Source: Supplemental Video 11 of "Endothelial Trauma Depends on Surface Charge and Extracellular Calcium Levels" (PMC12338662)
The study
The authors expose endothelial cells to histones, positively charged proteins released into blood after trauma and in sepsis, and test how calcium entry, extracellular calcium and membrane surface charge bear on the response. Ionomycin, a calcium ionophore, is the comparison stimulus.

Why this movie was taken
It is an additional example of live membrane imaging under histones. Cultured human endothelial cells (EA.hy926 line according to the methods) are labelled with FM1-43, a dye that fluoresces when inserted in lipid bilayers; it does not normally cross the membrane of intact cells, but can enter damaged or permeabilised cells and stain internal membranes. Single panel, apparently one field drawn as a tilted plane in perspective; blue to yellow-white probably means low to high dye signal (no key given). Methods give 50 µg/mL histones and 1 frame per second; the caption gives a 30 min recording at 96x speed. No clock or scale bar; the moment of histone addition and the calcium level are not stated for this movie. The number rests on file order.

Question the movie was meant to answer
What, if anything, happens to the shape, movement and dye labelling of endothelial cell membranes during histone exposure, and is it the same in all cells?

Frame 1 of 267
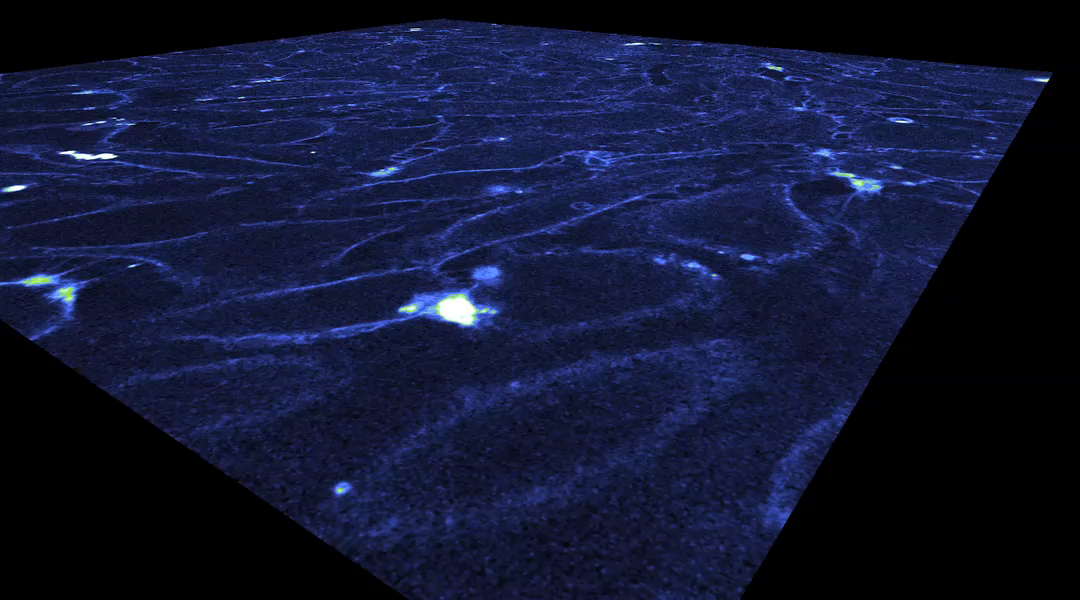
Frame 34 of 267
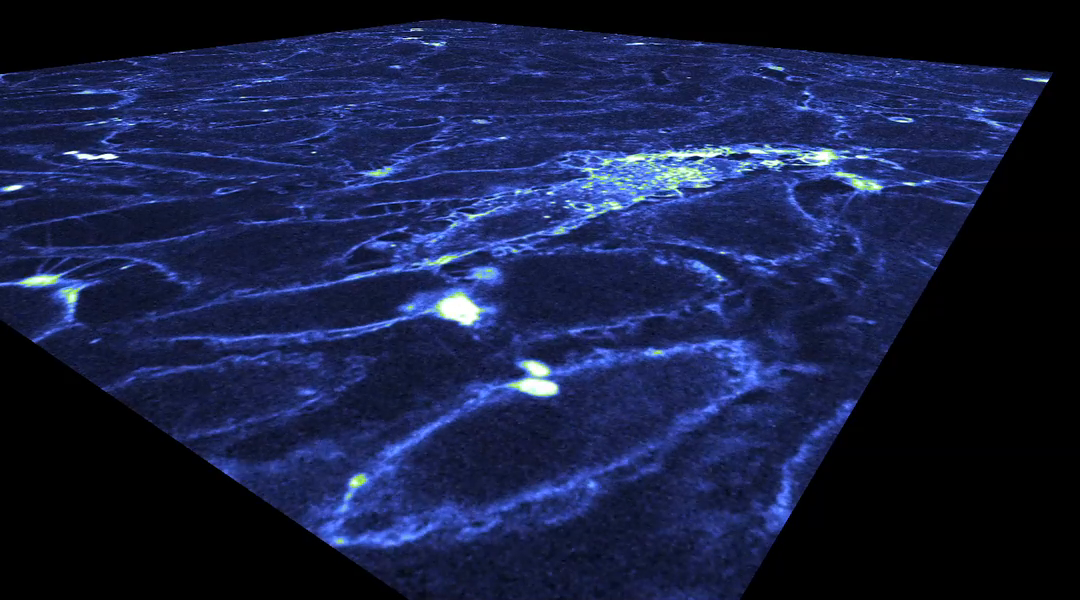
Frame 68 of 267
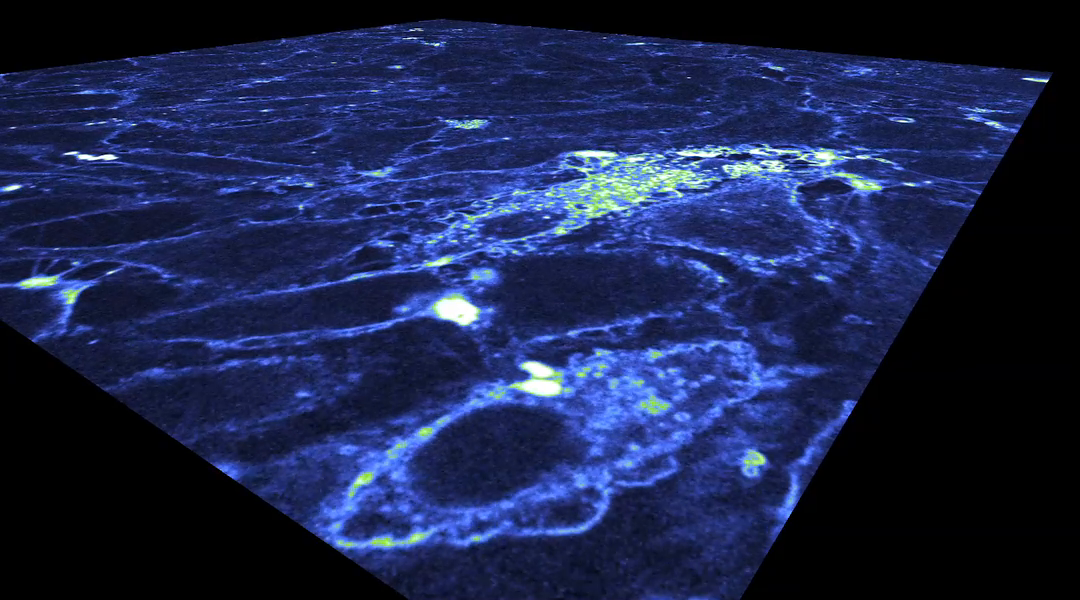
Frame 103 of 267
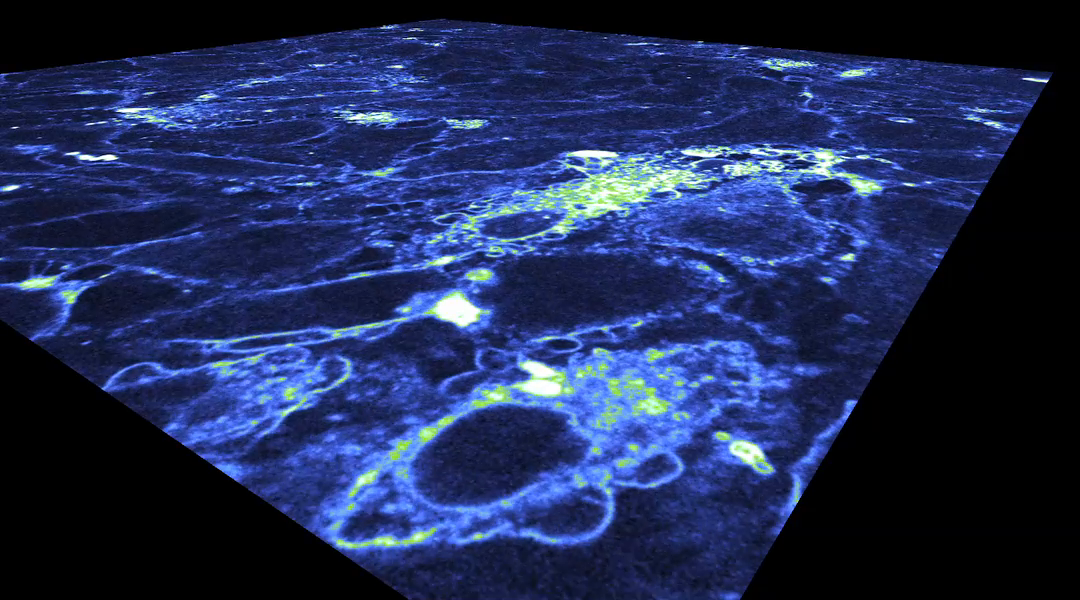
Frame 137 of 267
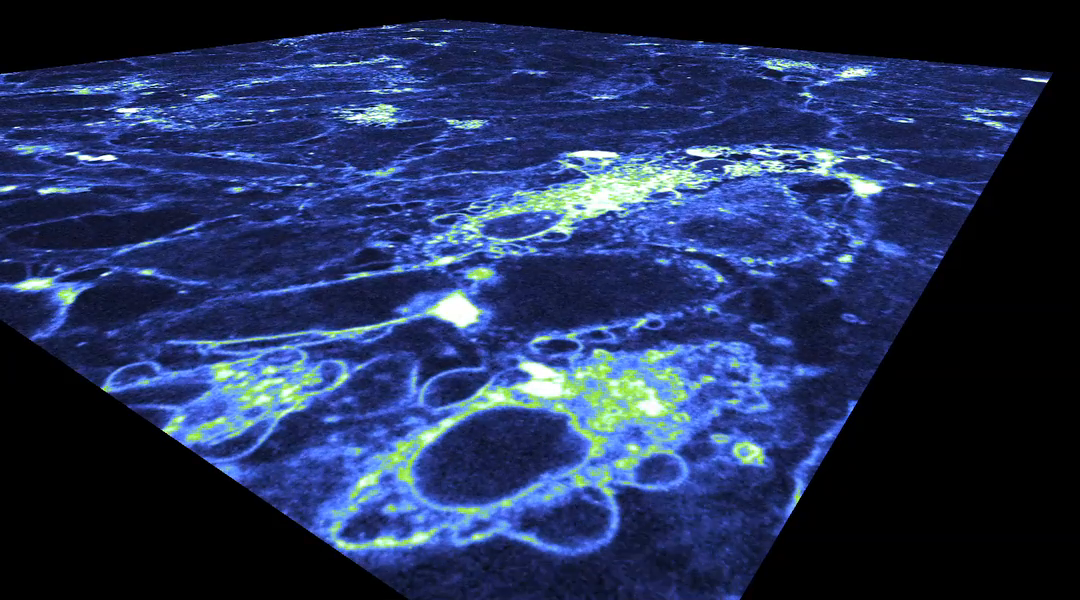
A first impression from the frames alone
The outer membrane brightens around the cell before dye enters. The frames show the second cell's perimeter brightening around nearly its whole length between about frames 8 and 34 while its interior stays almost black; haze appears only at about frames 34-39. Simple leakage through one hole does not need a perimeter-wide rise first. In other cells, scrambling of anionic lipid to the outer leaflet increases FM1-43 binding, so the order could be calcium-driven scrambling or altered surface charge first and permeability later (inference). Ruffling, ongoing dye equilibration and rounding of the edge into focus are alternatives. If the rise predicts which cell fails, it is a pre-injury surface signal directly relevant to the study's surface-charge question.

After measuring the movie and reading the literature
Cell-edge brightening is mostly shared by all cells
The outline of one histone-exposed cell does brighten before its inside fills with dye, but all ten other cell borders measured in the same field also brightened early, and the cell's own sharp jump begins at about the same moment as dye appears inside, so it is not shown to be an early warning of injury.

Does the surface of an endothelial cell change, in a way FM1-43 can see, before histones make that cell leaky? The deciding tests, a z-stack, a vehicle movie, annexin V and scramblase loss, are not available here. What can be tested is timing and sharing.

The first reader saw one near cell (B) whose outline brightened while its interior stayed dark. That is partly right. In frames 1-24 all four border segments of B gain label (42 to 70 on the upper left) while its perinuclear interior hardly moves, 27.4 to 29.1. But 10 of 10 border segments outside B also rise, including both edges of the neighbour that never fills (62 to 80 and 43 to 60). The field-wide rise slows and then dips, as dye still loading or a small focus drift would give. The dye was added immediately before imaging, but the cause is inferred. Elsewhere the early rise barely separates regions that later fail (11.3) from those that stay dark (8.6).

At frames 27-31 something specific happens to B: its border gains 23 units by frame 38, against 1-2 elsewhere. This is when dye appears inside. Border onsets are frames 28, 28, 31 and 28; interior onsets 27, 27 and 29, and every depth band inside the outline turns up at about the same time. Two facts cut the other way: a piecewise fit puts B's upper border seven frames before its perinuclear area, and that area fills more slowly than the border.

No clear lead was found in three of three cells timed. Cell C keeps a flat border for about 50 frames, then border and interior rise together at about 84-88. In Supplemental Video 9, one cell has border onsets at frames 44-51 and interior onsets at 45-49. In Supplemental Video 10 a cell fills as a patch, by eye.

What survives is B's early excess: 22.7 against about 12 at the same depth. Lipid scrambling could do this; FM1-43 has been used that way in pulsed Jurkat cells (PMC1624827). So could shape: B's outline starts broad and faint, and in Supplemental Video 8 a rounding cell's rim brightens without obvious filling. One cell cannot decide.

The source paper says dye spreads from outer to internal membranes but excluded outer-membrane signal from its traces. I judge the observation partly confirmed, the pre-injury signal not supported, and the shared rise most likely a labelling or focus effect.

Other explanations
1. Cell-specific shape change in B (ruffling, retraction, edge coming into focus). For: B's outline starts broad and faint and later narrows and brightens, bright bodies appear on it from frame 12 and blebs later; in media-11 a rounding cell's rim brightens with no obvious filling (1 cell, by eye). Against: no z-stack, so it cannot be separated from dye binding. About 50% as the cause of B's twofold excess (compatible with the best explanation).
2. Anionic lipid scrambling or charge change before permeability. For: FM1-43 surface rise is used as a readout of phosphatidylserine externalisation in pulsed Jurkat cells; B's early excess precedes entry. Against: no clear lead in cell C or media-12; early rise barely separates fates; bound histones might compete with a cationic dye (inference). About 10%.
3. Low-level dye entry into peripheral cytoplasm already in frames 8-24. For: the outermost ~22 px band of B rises early. Against: perinuclear interior is flat until 27. About 15-20% as a contributor.
4. Display rescaling. Against: background below B moves only 21.7 to 22.7 over frames 1-24 and dark interiors hardly move. Under 5%.

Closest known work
PMC1624827 (opened by passages), nearest: in Jurkat cells, nanosecond pulses raise surface FM1-43 fluorescence, read as PS externalisation adding electrostatic attraction for the dye. Same dye and proposed logic; differs in stimulus, cell type and a response over seconds to minutes. It shows the scrambling idea is known, not that it happens here. Left as new: only B's unexplained twofold early excess, in one cell.
PMC12338662 (source; opened by passages): same movies; reports outer-to-inner spread of dye and PS exposure at 1 h; border signal excluded from its traces.
PMC12236488 (opened, search for FM1-43 gave no match): TMC scramblases in hair cells; not a test of this.
PMC3639203 (abstract only): annexin V after pulsed fields. PMC7461478 (abstract only): histone H4 permeabilises neutrophils.

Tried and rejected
Display gain change rejected (background below B 21.7 to 22.7 over frames 1-24). Near-identical frames recur through the file, as frame-rate conversion would give, limiting timing to about 1-2 frames. Piecewise fits gave border breaks 23-27 and interior breaks 23-30; two border segments at 23 against perinuclear 30 favour a lead, left interior at 23 does not. The exponential term is poorly determined, so I relied on the 3-sd onset test; that test also flagged small bumps in E and L1 at frame 26 and N's lower border at 34, so onset alone does not prove permeability. Cell A was not used: it begins to fill from one end by frames 4-8, before a baseline exists; its local bright patch argues against a whole-outline rise first, although its ridge rise by frame 24 (47.7) includes entry. Media-13's cell filled as a patch at about frames 64-70 without an obvious outline rise, by eye only. One script ran out of memory after printing its first results.

